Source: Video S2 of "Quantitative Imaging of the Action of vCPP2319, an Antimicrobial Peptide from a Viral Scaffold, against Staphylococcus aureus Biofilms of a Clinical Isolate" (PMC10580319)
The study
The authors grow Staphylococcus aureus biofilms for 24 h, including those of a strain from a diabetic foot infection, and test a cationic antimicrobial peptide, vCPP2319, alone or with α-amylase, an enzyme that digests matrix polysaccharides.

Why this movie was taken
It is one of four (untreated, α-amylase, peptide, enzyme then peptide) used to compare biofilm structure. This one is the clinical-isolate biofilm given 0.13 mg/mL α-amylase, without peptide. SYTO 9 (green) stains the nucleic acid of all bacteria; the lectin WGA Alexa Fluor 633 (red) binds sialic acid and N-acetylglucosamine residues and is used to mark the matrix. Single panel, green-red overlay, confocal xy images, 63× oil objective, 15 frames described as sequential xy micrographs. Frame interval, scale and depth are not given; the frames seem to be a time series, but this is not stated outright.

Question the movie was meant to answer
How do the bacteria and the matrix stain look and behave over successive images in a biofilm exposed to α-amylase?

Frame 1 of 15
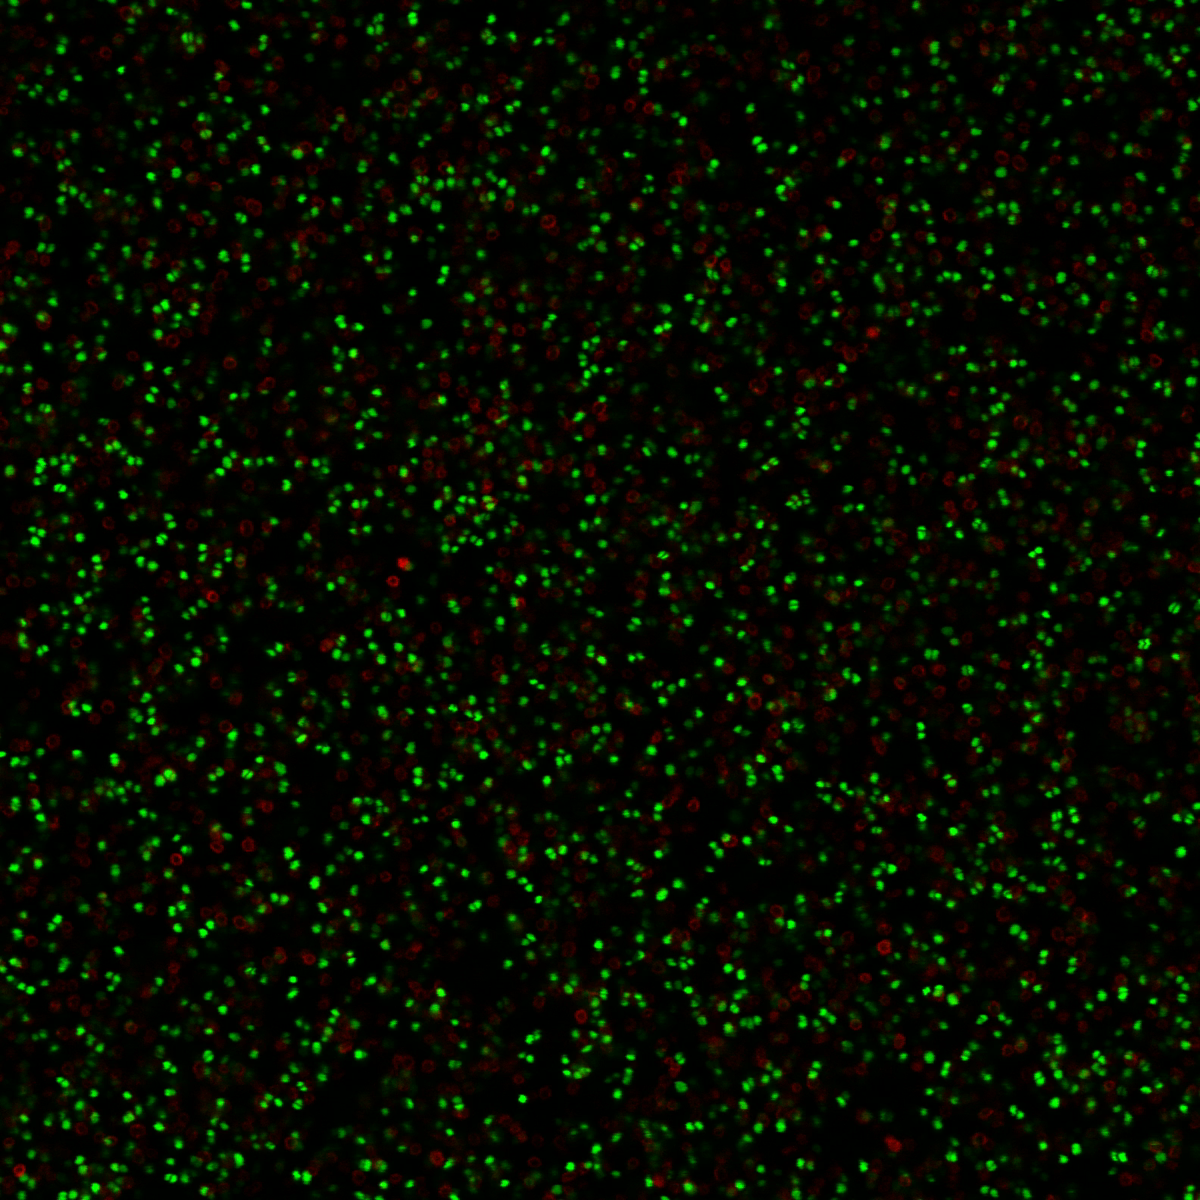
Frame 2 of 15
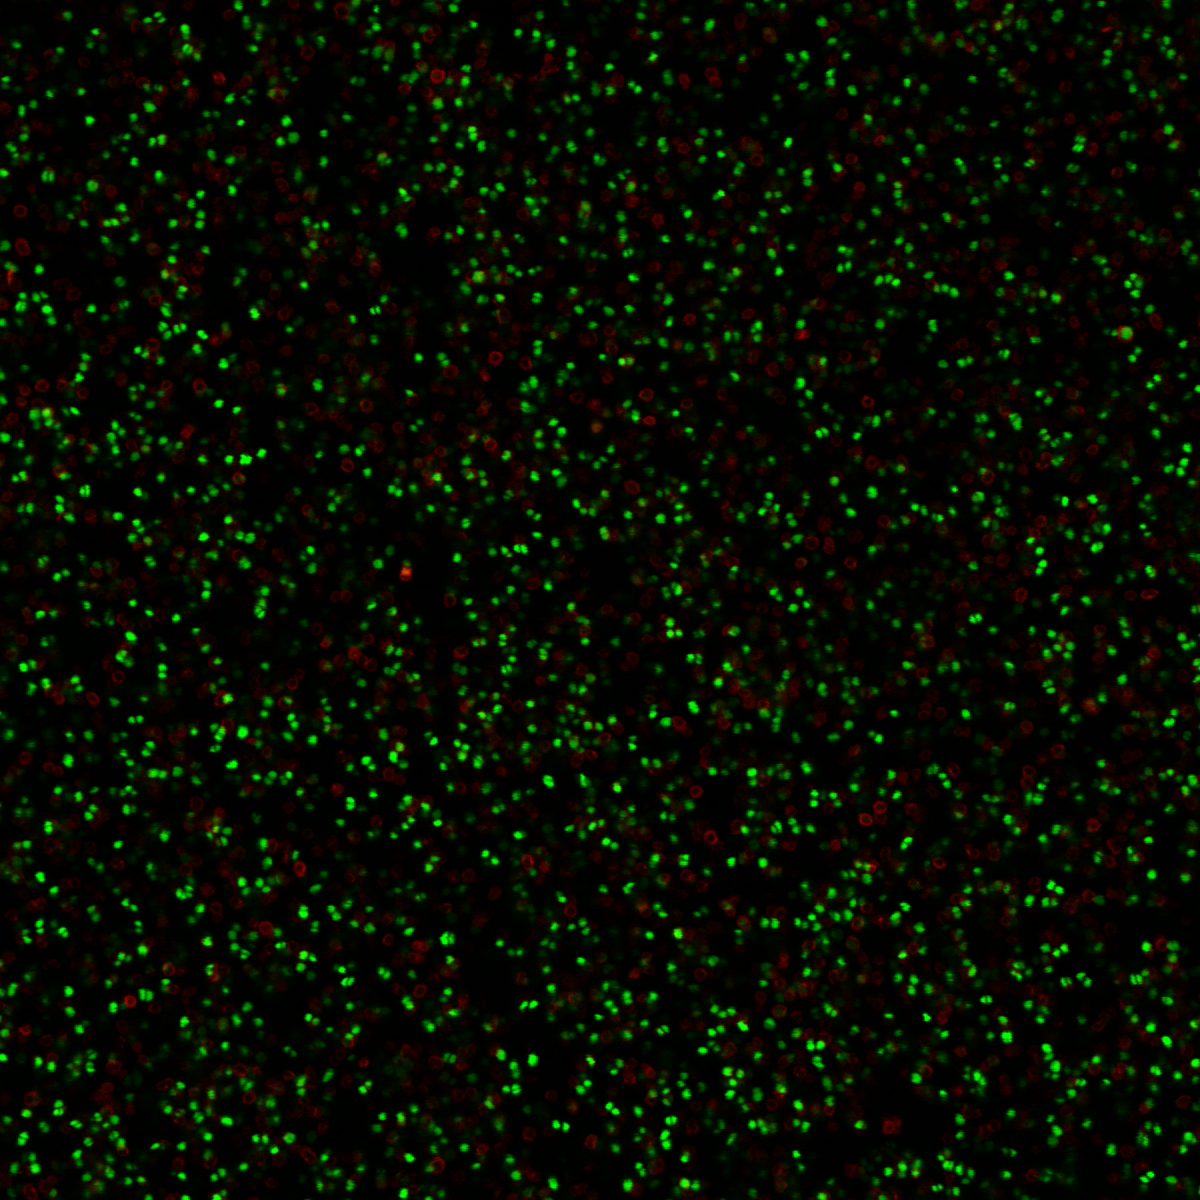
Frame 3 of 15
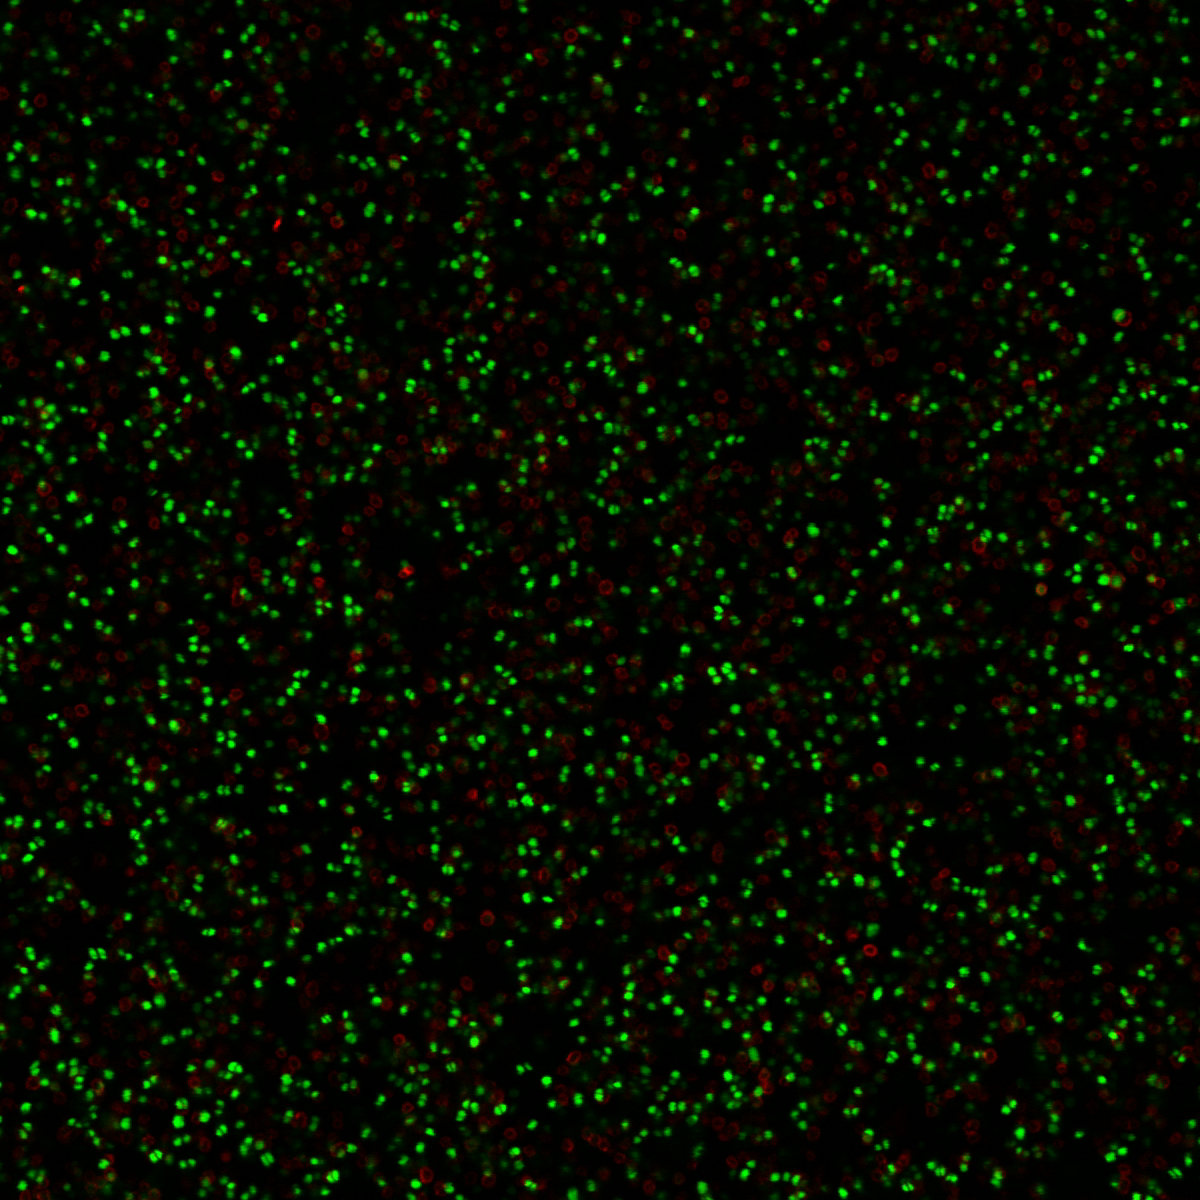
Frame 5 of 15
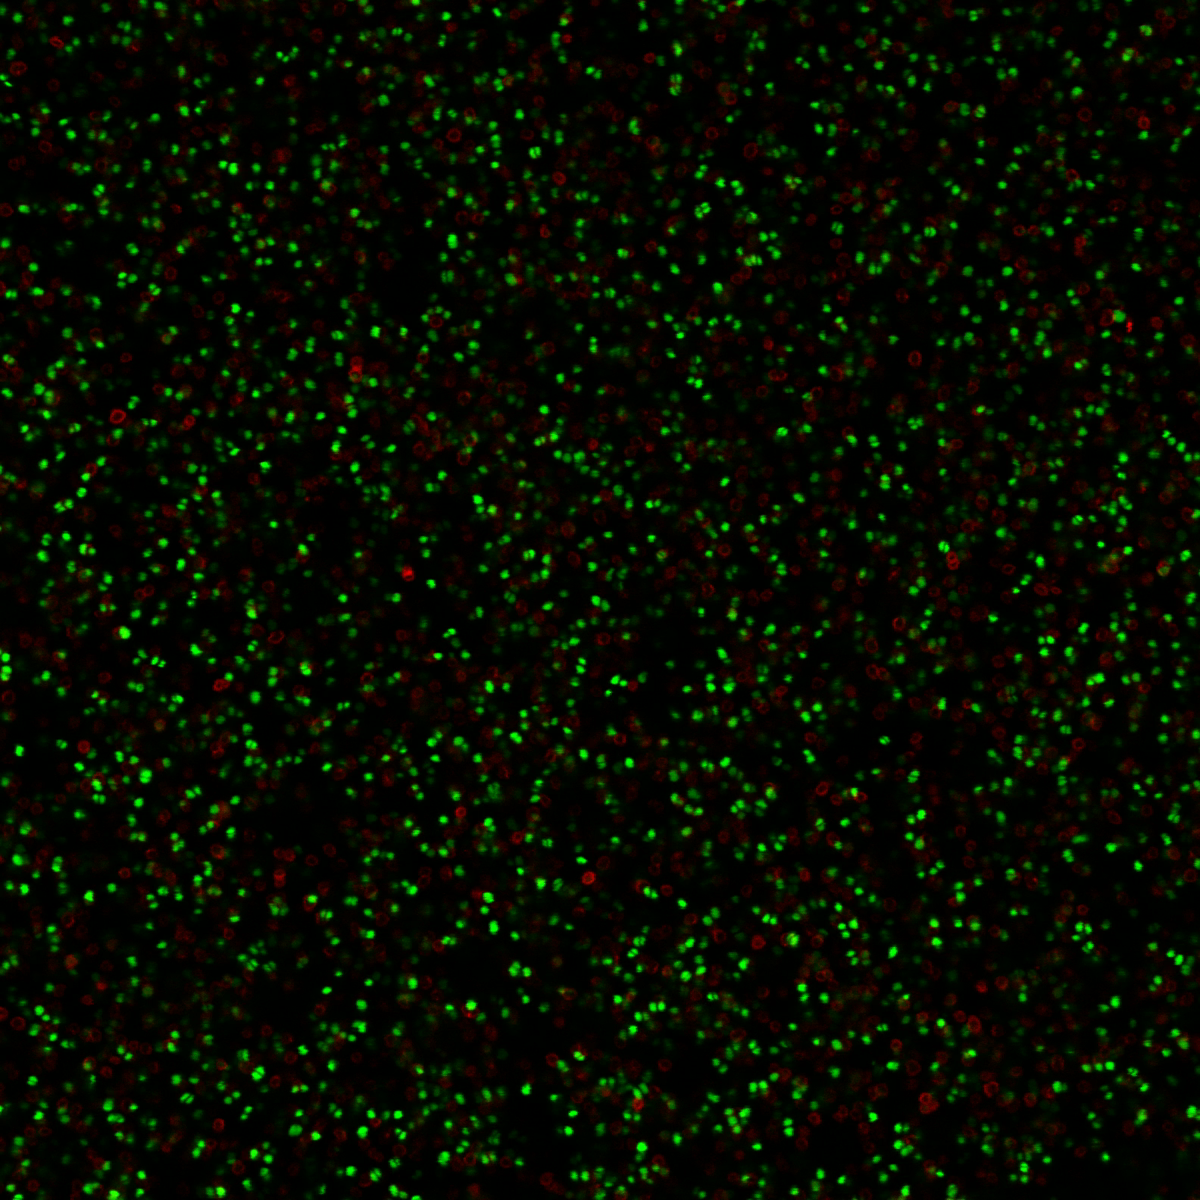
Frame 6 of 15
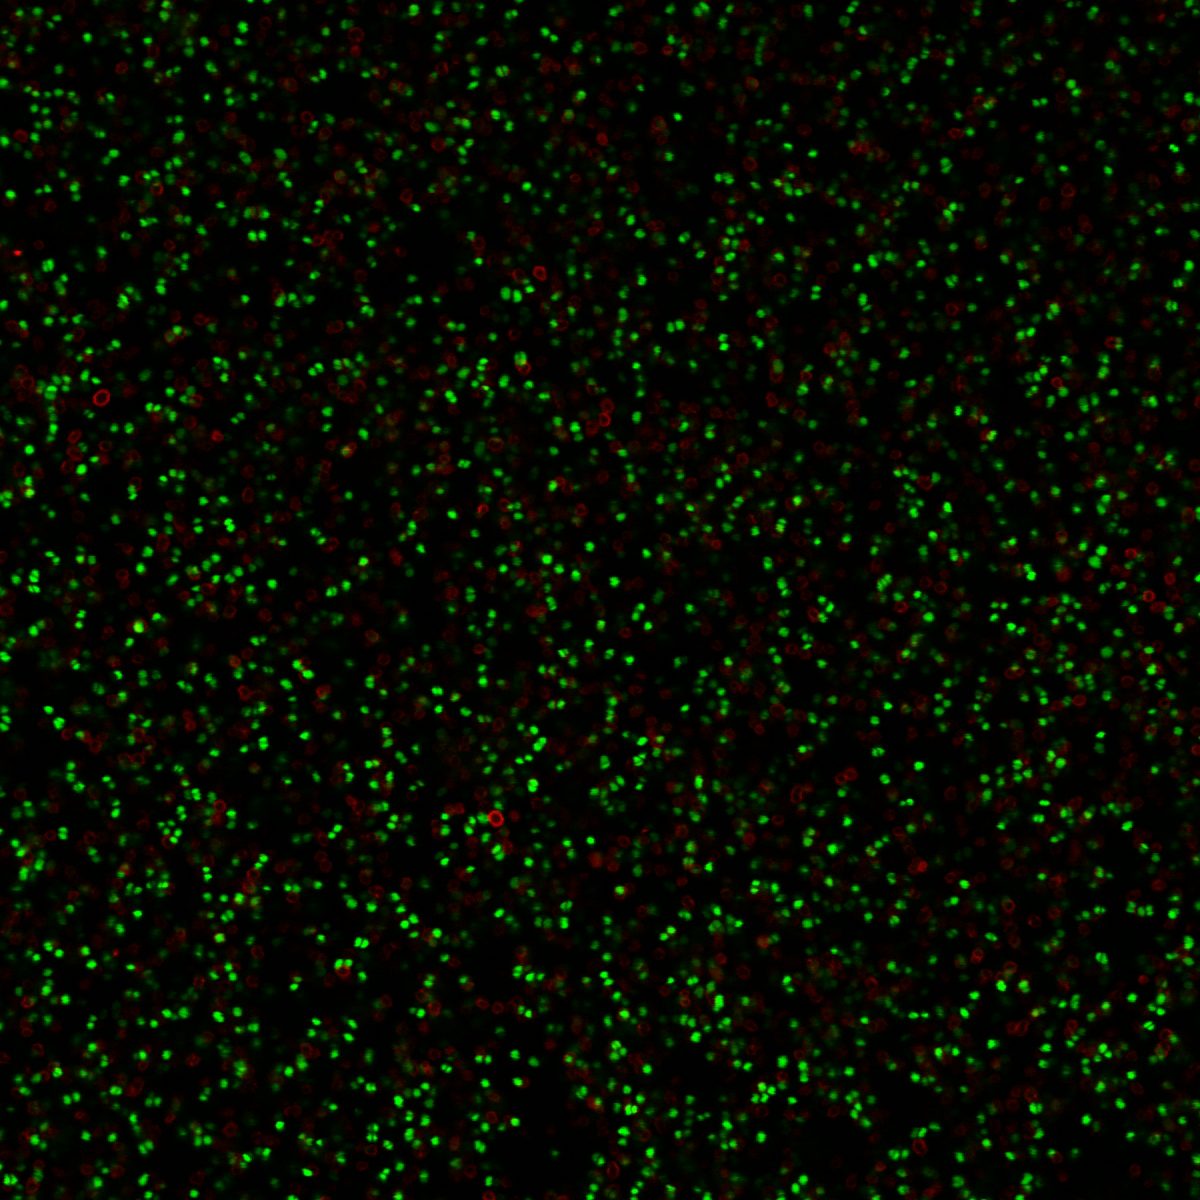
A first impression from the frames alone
Cocci in this layer are mobile: nearly every cell position changes between frames while density stays constant. Seen: neighbouring frames share almost no cell pattern, yet the scatter and counts are steady and cell outlines are not smeared. Known: S. aureus cannot swim. Per my notes, untreated cells stay in place. Inference: most cells have lost mechanical contact with a scaffold, and the loss was complete before frame 1. An alternative the study does not raise is that the plane samples a settled or resuspended layer of free cells above an attached biofilm. Such a layer would also hold a steady density without any ongoing enzyme effect. Cell mobility could separate treatments better than stain area, because it measures cohesion directly. Also from my notes, cells are fixed in the enzyme-then-peptide movie, so the peptide might re-bridge loose cells or the plane might differ.

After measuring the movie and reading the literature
Enzyme-treated staph biofilm cells drift between frames
In one movie of a Staphylococcus biofilm treated with a sugar-digesting enzyme, almost no cell is still in place in the next frame, whereas cells stay put in the untreated, peptide and enzyme-then-peptide movies; the authors already report this increased movement.

What cannot be tested comes first. There is one enzyme-only movie, with no frame interval, no stated depth and no inactive-enzyme control, so cause and depth remain inferred and the claim covers one field.

Staphylococcus aureus does not swim (established), so cells held in a biofilm should stay put. In the untreated, peptide and enzyme-then-peptide movies they do: 94.5-96.8% of green cell positions recur in the next frame. In the alpha-amylase movie only 363 of 21,561 recur, 1.68% against 1.33% by chance; WGA-stained bodies behave alike, 374 of 21,980. Counts and brightness stay nearly flat. The observation is confirmed.

It is not a depth series. A point-scanning confocal draws each cell row by row, so moving cells become ragged along one axis only. That occurs in 8 of 8 frames measured here (5,311 bodies, ratio 1.66) and in none of the other three movies (0.89-1.01). The raggedness differs between cells on the same rows, excluding vibration, and synthetic jitter reproduces it. A weak memory between neighbouring frames is positive in 14 of 14 pairs.

Some measurements speak against a picture of uniformly free cells. A small excess of sites is repeatedly occupied, including one bright WGA-stained body, and the memory does not keep spreading with time as simple free diffusion would. A small slow minority, movement out of the plane, or hindered motion would fit; I cannot choose between them, and I no longer favour a true suspension over a very weak medium.

The favoured cause is loss of matrix tethering. The control was matched for washes and time, and WGA staining, height and biomass fall. Amylase disperses S. aureus biofilm elsewhere, but buffer alone released about 40% of cells in one plate model, and enzyme preparations can be mixtures. The reader's alternative, loose cells over an attached layer, stays open: the published side view shows no packed base, but side views of moving cells are unreliable. Why cells are fixed after peptide, by bridging or by wash-off of loose cells, is also open.

The source paper already states that bacterial mobility increases in Video S2, attributes it to a looser matrix, contrasts it with peptide alone and proposes peptide cross-bridging. Figures 5, S4 and S6 and the video legend add no mobility data. Brownian tracking as a readout of biofilm cohesion is also published, for beads. What remains new is the measured size of the effect in one movie, so interest is low.

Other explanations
(a) z-series or different fields: about 3%. Against: jitter only along the slow-scan axis in 8 of 8 frames, recurring sites, flat counts. For: no timing metadata.
(b) Drift, vibration or bulk flow: about 2%. Against: no shift restores the pattern; jitter not shared along rows, r=0.02.
(c) Detached or settled free cells over an attached layer: about 25%. For: depth of the movie not stated; motion alone cannot separate this. Against: Fig 5A at z=2 um looks equally sparse and its xz view shows no packed base, but xz of moving cells is itself scrambled. The needed test, z-resolved time series, cannot be run here.
(d) Washing or weak adhesion rather than enzyme action: about 15%. For: about 40% dispersal by PBS in PMC7393775. Against: matched untreated control is fixed.
(e) Another activity in the enzyme preparation: about 20%; PMC11002645 warns that commercial preparations are mixtures. Untested. The causal rivals c-e overlap, so they do not sum to one.
(f) Why S4 is fixed: peptide cross-bridging (authors, for compaction) or loose cells washed away. Not separable here.

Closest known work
Nearest is the source itself, PMC10580319 (opened): same movie, same observation, same proposed cause; what is left is only the measurement (turnover at chance level, within-frame jitter, fixed S4). PMC7925071 (opened): 1-um beads in biofilms show mainly Brownian motion, greater in E. faecalis and curli-lacking biofilms; same principle and confocal tracking, but beads, other species, genetic not enzymatic. PMC7393775 (opened): alpha-amylase significantly disperses S. aureus biofilm over PBS by CFU, with about 40% dispersal by PBS alone in the plate model; same enzyme class, no motion imaging in the passages read. PMC11002645 (opened): commercial amylase disperses S. aureus biofilm by crystal violet; mixture caution. PMC8950232 (abstract only): particle-tracking microrheology of S. aureus biofilms.

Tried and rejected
Rejected: drift by global registration; z-series, by within-frame jitter; shared line jitter; duplicate frames. Withdrawn from my first draft: simple diffusive broadening of the cross-correlation with lag (half-width nearly constant), and the 65% given to a free suspension. Not possible: absolute diffusion coefficient, depth-resolved motion, enzyme-control comparison. A check returned nothing; rerun as checks. Four literature searches for enzyme-induced cell motion in biofilm found no direct precedent other than the source, which is not proof of absence.

